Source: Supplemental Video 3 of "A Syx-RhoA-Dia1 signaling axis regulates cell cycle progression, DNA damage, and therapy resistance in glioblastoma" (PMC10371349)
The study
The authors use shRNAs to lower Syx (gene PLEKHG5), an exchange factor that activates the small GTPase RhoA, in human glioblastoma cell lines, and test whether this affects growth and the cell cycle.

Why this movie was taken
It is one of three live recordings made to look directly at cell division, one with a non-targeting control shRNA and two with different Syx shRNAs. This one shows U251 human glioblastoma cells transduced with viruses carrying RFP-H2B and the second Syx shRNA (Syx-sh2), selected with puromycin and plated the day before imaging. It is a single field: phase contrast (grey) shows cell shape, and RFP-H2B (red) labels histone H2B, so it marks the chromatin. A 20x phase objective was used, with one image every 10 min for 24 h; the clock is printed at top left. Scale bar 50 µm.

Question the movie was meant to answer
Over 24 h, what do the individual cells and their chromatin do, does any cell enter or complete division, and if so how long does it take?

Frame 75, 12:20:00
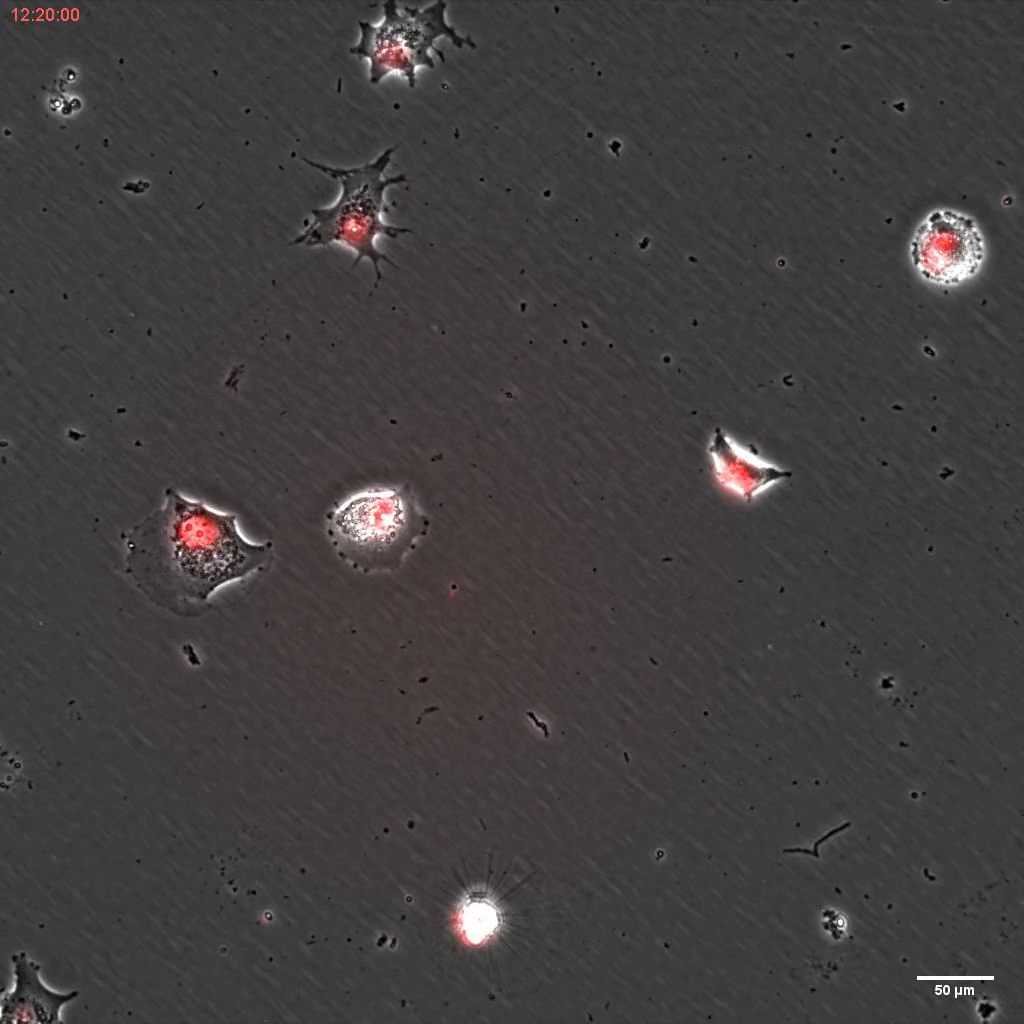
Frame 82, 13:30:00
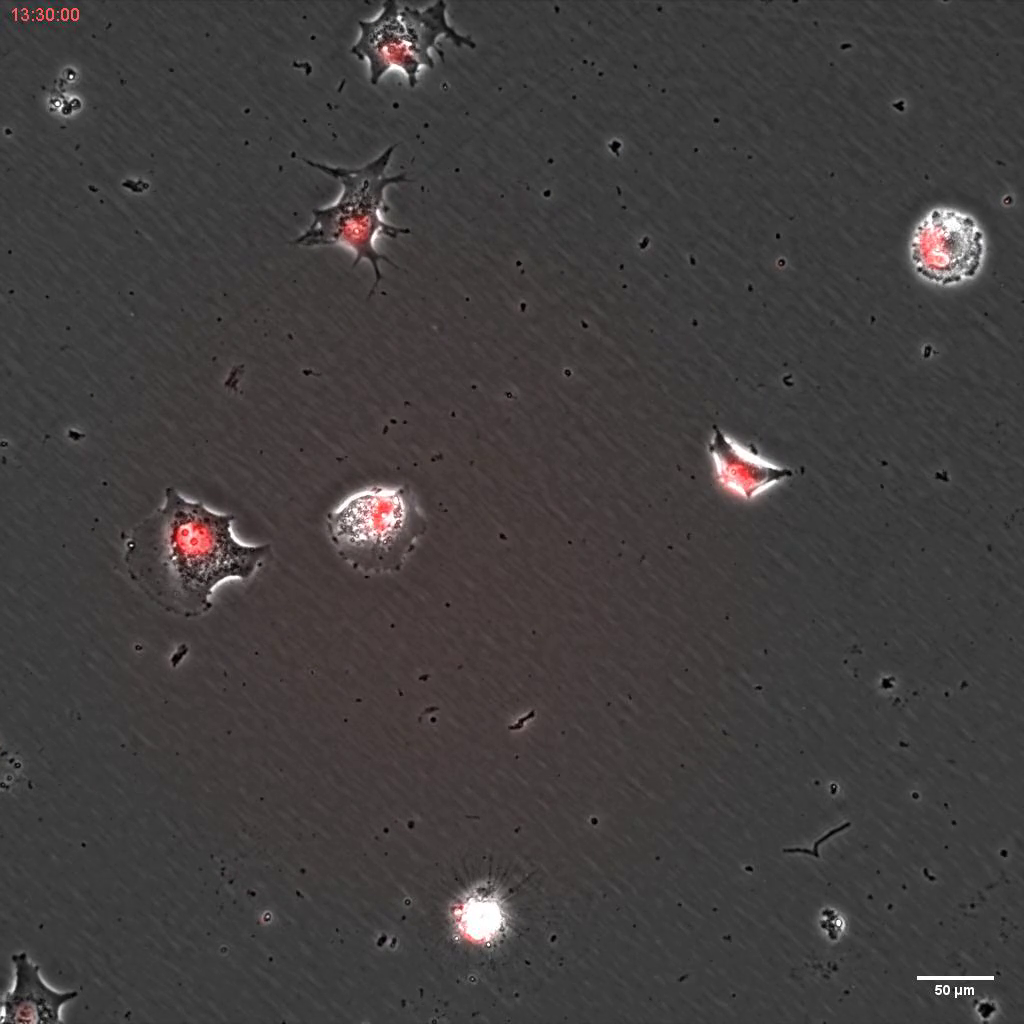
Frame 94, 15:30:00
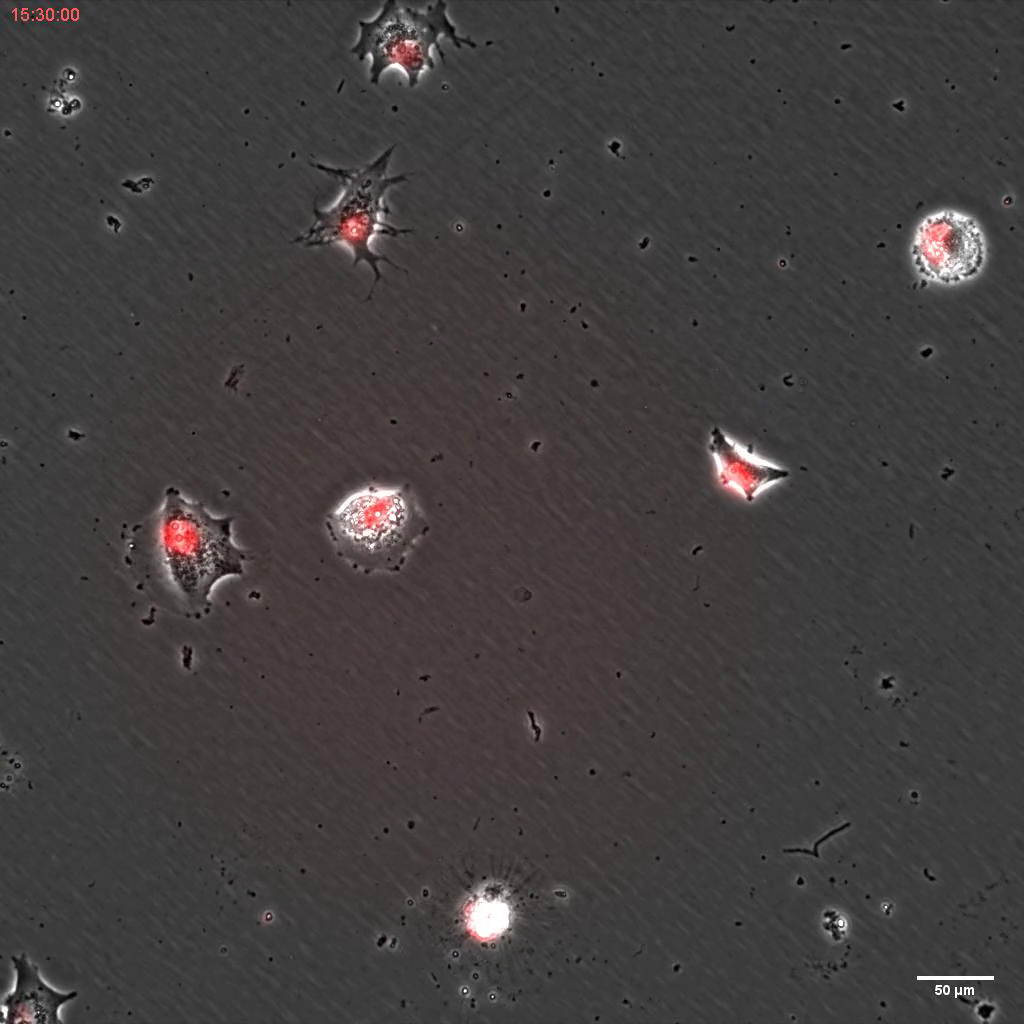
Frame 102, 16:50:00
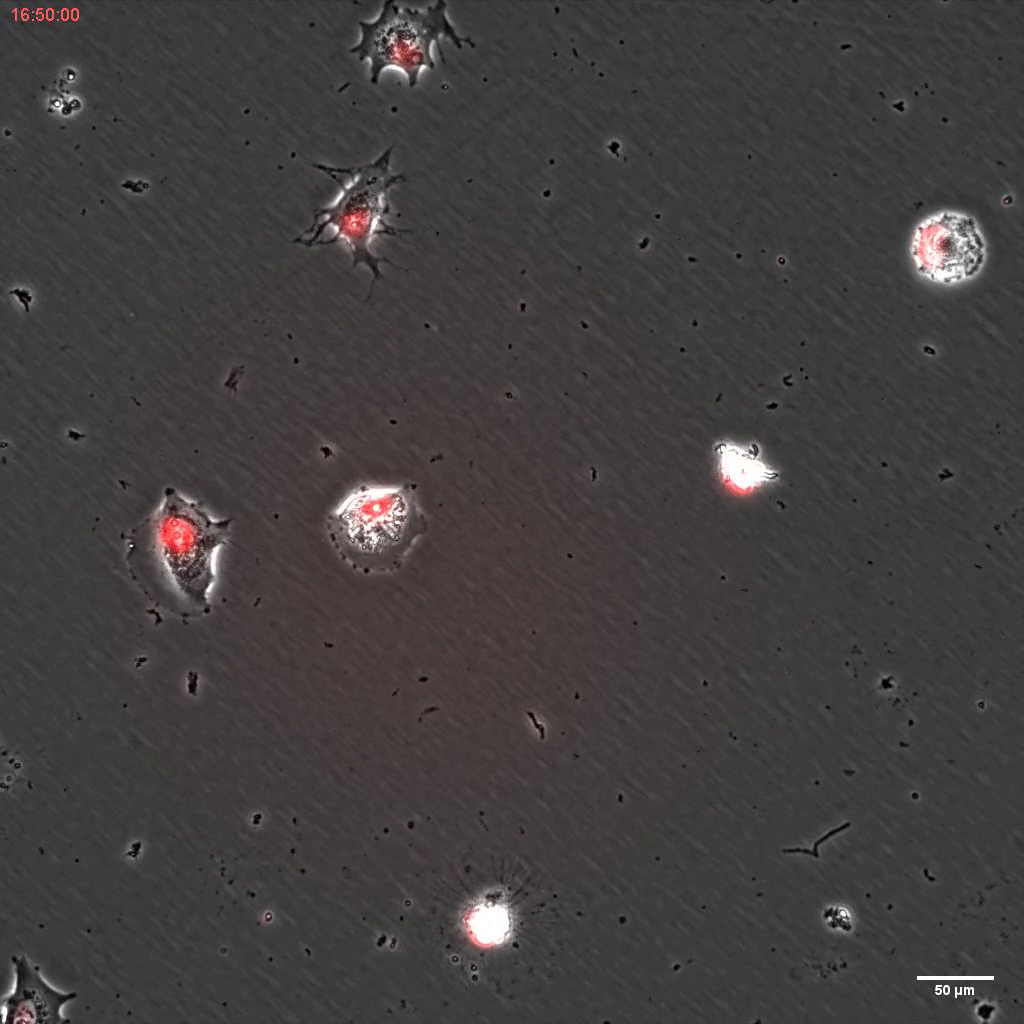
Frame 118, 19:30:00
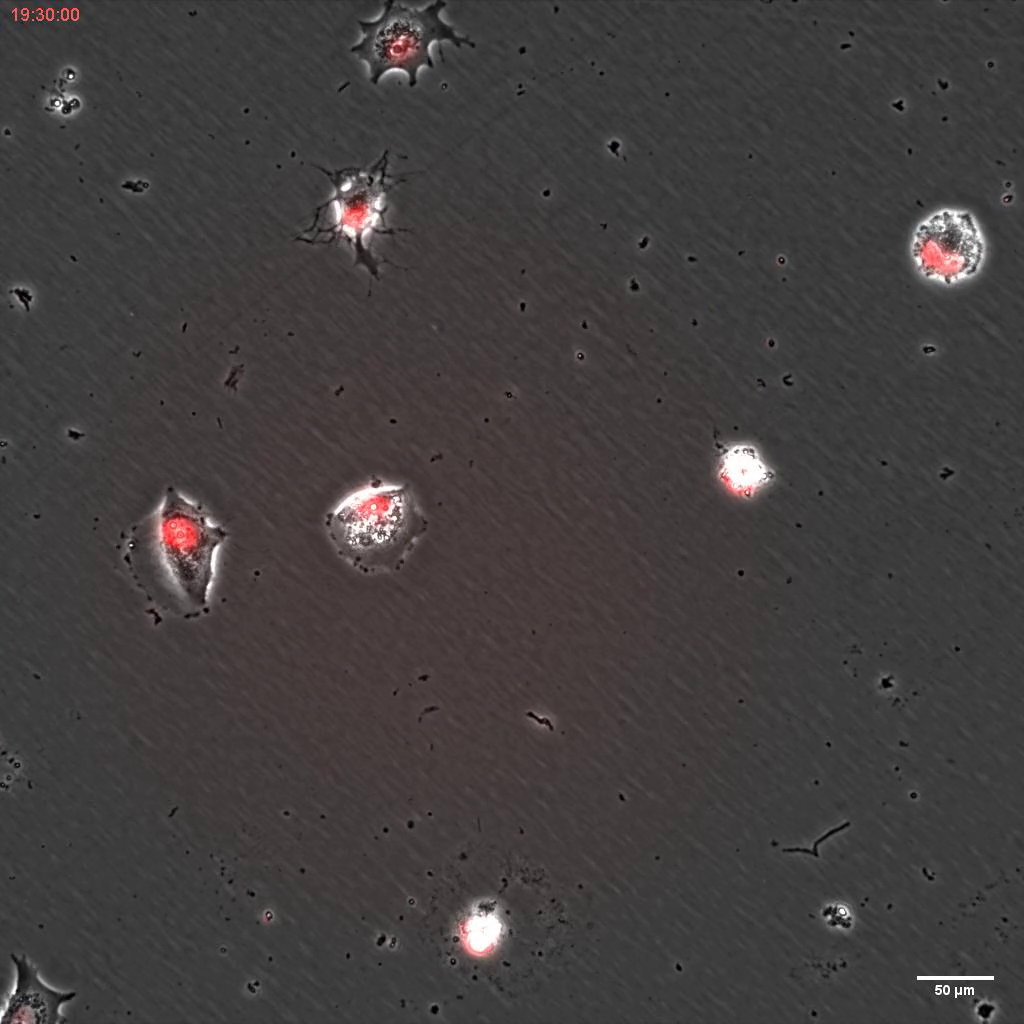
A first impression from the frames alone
Two spread cells collapse within one frame, then sit as balls for 7 h and 5.5 h before a sudden blister. Frames and notes: the flat cell rounds between 11:40 and 11:50 and blisters at 19:10. The angular cell rounds between 15:50 and 16:00 and blisters at 21:30. Each blister comes with one-frame shrinkage of the bright body. Neither cell respreads or leaves daughters. Established: actomyosin contraction drives both mitotic rounding and apoptotic contraction, and long mitotic arrest can end in death. Inference: both cells follow the same two-step programme, with a contraction that needs strong Rho/ROCK-type force despite lowered Syx, then a delayed membrane event. Death from interphase fits the flat nuclei just before collapse, but death after a hidden mitotic arrest would give a similar delay and is not excluded because the bright bodies mask chromatin.

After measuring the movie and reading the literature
Syx-depleted cells snap round, blister hours later
Two of about eight tumour cells with lowered Syx pull into balls within 10 minutes and suddenly blister 7.3 and 5.5 hours later, which most likely is ordinary apoptosis followed by failure of the cell membrane, although neither caspase activity nor leakage was measured in them.

What cannot be tested comes first: this movie has no caspase or leakage dye, the bright balls mask chromatin, and Syx or ROCK was not changed in these cells. Cause and mechanism are therefore inferred.

What is seen is solid. In a field of about eight glioblastoma cells with lowered Syx, two collapse into balls within one 10-min interval and never respread or divide. The flat cell rounds between 11:40 and 11:50; its bright area goes from 14 to 1,255 pixels. At 19:10 the body shrinks by 28% in one frame, its radial fibres break and a dark blister appears. The angular cell rounds between 15:50 and 16:00 and blisters at 21:30 with a 26% shrinkage. Stage drift, splicing and a field-wide change are excluded.

The two balls differ. The flat cell stays fairly smooth; the angular cell blebs for hours. This argues against one tight programme.

Did they die from interphase? The flat cell's nucleus is unchanged in area, brightness and texture to the last frame before collapse. The angular cell's nucleus is not steady: its visible area and texture rise slowly as the cell flattens. So the clean evidence is one of two cells, and the measure was not validated on a cell about to divide. Nor is the fast snap specific: a dividing sh1 cell rounds just as quickly, though into a smooth sphere with visible central chromatin, and has two daughters within about 50 min.

In the Syx-sh1 movie one cell snaps and blisters about 4 h 40 min later, but slowly. Another balloons without the snap or the delay. In the control movie none was found; 1 of 53-55 bright-body tracks lasted over 3 h and was an old corpse. That field is crowded, so dependence on Syx is not shown.

The best explanation is apoptosis followed by secondary necrosis (about 0.75); death after mitotic arrest remains possible (about 0.15), perhaps for one cell only. The source paper shows caspase activation in U251 after Syx knockdown, as bulk and endpoint data. Caspase-cleaved ROCK1 gives forceful contraction, so contraction despite lowered Syx is no surprise. Blebbing leading to ballooning is published, and gasdermin E changes its speed.

Left as new is only the timing in two cells. A practical caution remains: the Methods take shrinking and rounding as the start of mitosis, which these deaths also show. Whether any was counted that way is unknown.

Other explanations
1) Mitotic rounding, arrest, death in mitosis: about 0.15. For: prolonged mitosis is reported; mitotic cells also round within one interval and leave retraction fibres (established); the flat cell's ball is fairly smooth; chromatin is masked. Against: flat-cell H2B unchanged to 10 min before; mitotic balls here and in Fig. 2E are smooth spheres with a visible central chromatin mass; the angular ball is irregular and blebbing. Could be right for one cell and not the other.
2) Primary lytic death in one step (pyroptosis, necroptosis): about 0.05. Against: hours between collapse and blister. A gasdermin E role in the second step is untested.
3) Trigger unrelated to Syx (light, virus, puromycin): not a rival to apoptosis but not excluded as its cause. 0 equivalents in the NT movie, one field, different density.
4) Blister as a shape change or survivable bleb without membrane failure: about 0.05. No leakage dye; against, broken fibres and sustained shrinkage.
5) Focus, drift, splicing: below 0.01.

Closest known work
Nearest: PMC5216131 (opened by passages): apoptotic blebbing progressing to membrane ballooning by time-lapse, through caspase-3 cleavage of DFNA5/gasdermin E. Same order of events; differs in cells, trigger and molecular tests.
PMC8087448 (opened by passages): caspase-cleaved ROCK1 needed for forceful apoptotic contraction and blebbing in fibroblasts. Same kind of collapse; no Syx.
PMC8720079 (opened by passages): gasdermin E speeds permeabilisation after apoptosis in L929 cells; without it permeabilisation is slower.
PMC10371349 (source, opened): apoptosis after Syx knockdown in bulk and endpoint images, no single-cell sequence.
PMC7736842 (abstract opening only): PLEKHG5 knockout U251-MG, autophagy and survival. PMC10657445 (abstract opening only): NINJ1 in secondary necrosis.
Left as new: only the single-cell timing (7 h 20 min, 5 h 30 min) in two Syx-sh2 U251 cells, with one partial repeat in sh1.

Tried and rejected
Checks used a wrong crop for the angular cell; redone. Bright-body tracking at three thresholds in NT: 53-55 tracks, median 6-7 frames, 1 over 3 h, which is a grey H2B-free corpse already present at frame 108. It does detect both main cells and the sh1 collapse. sh1 smooth ball near (315,652): already round at frame 1, no visible collapse, blister or daughters to 145, not counted. sh1 cell rounding slowly at frames 126-145: no snap or blister, not counted.
Against my reading: the dividing sh1 cell also rounds within one interval; angular nucleus area and CV rise before collapse; the sh1 repeat's blister grows slowly with no one-frame shrinkage seen; flat-cell bright area partly recovers after its drop. Not tested: nuclear measure on a cell about to divide. A pre-collapse rise in the flat cell's frame change (4.1, then 5.1) stays under the earlier maximum of 6.2 and is not claimed. Red glow in the blisters (red above green by 18 and 34; background 0 and 6) may be RFP leak or halo; not used.

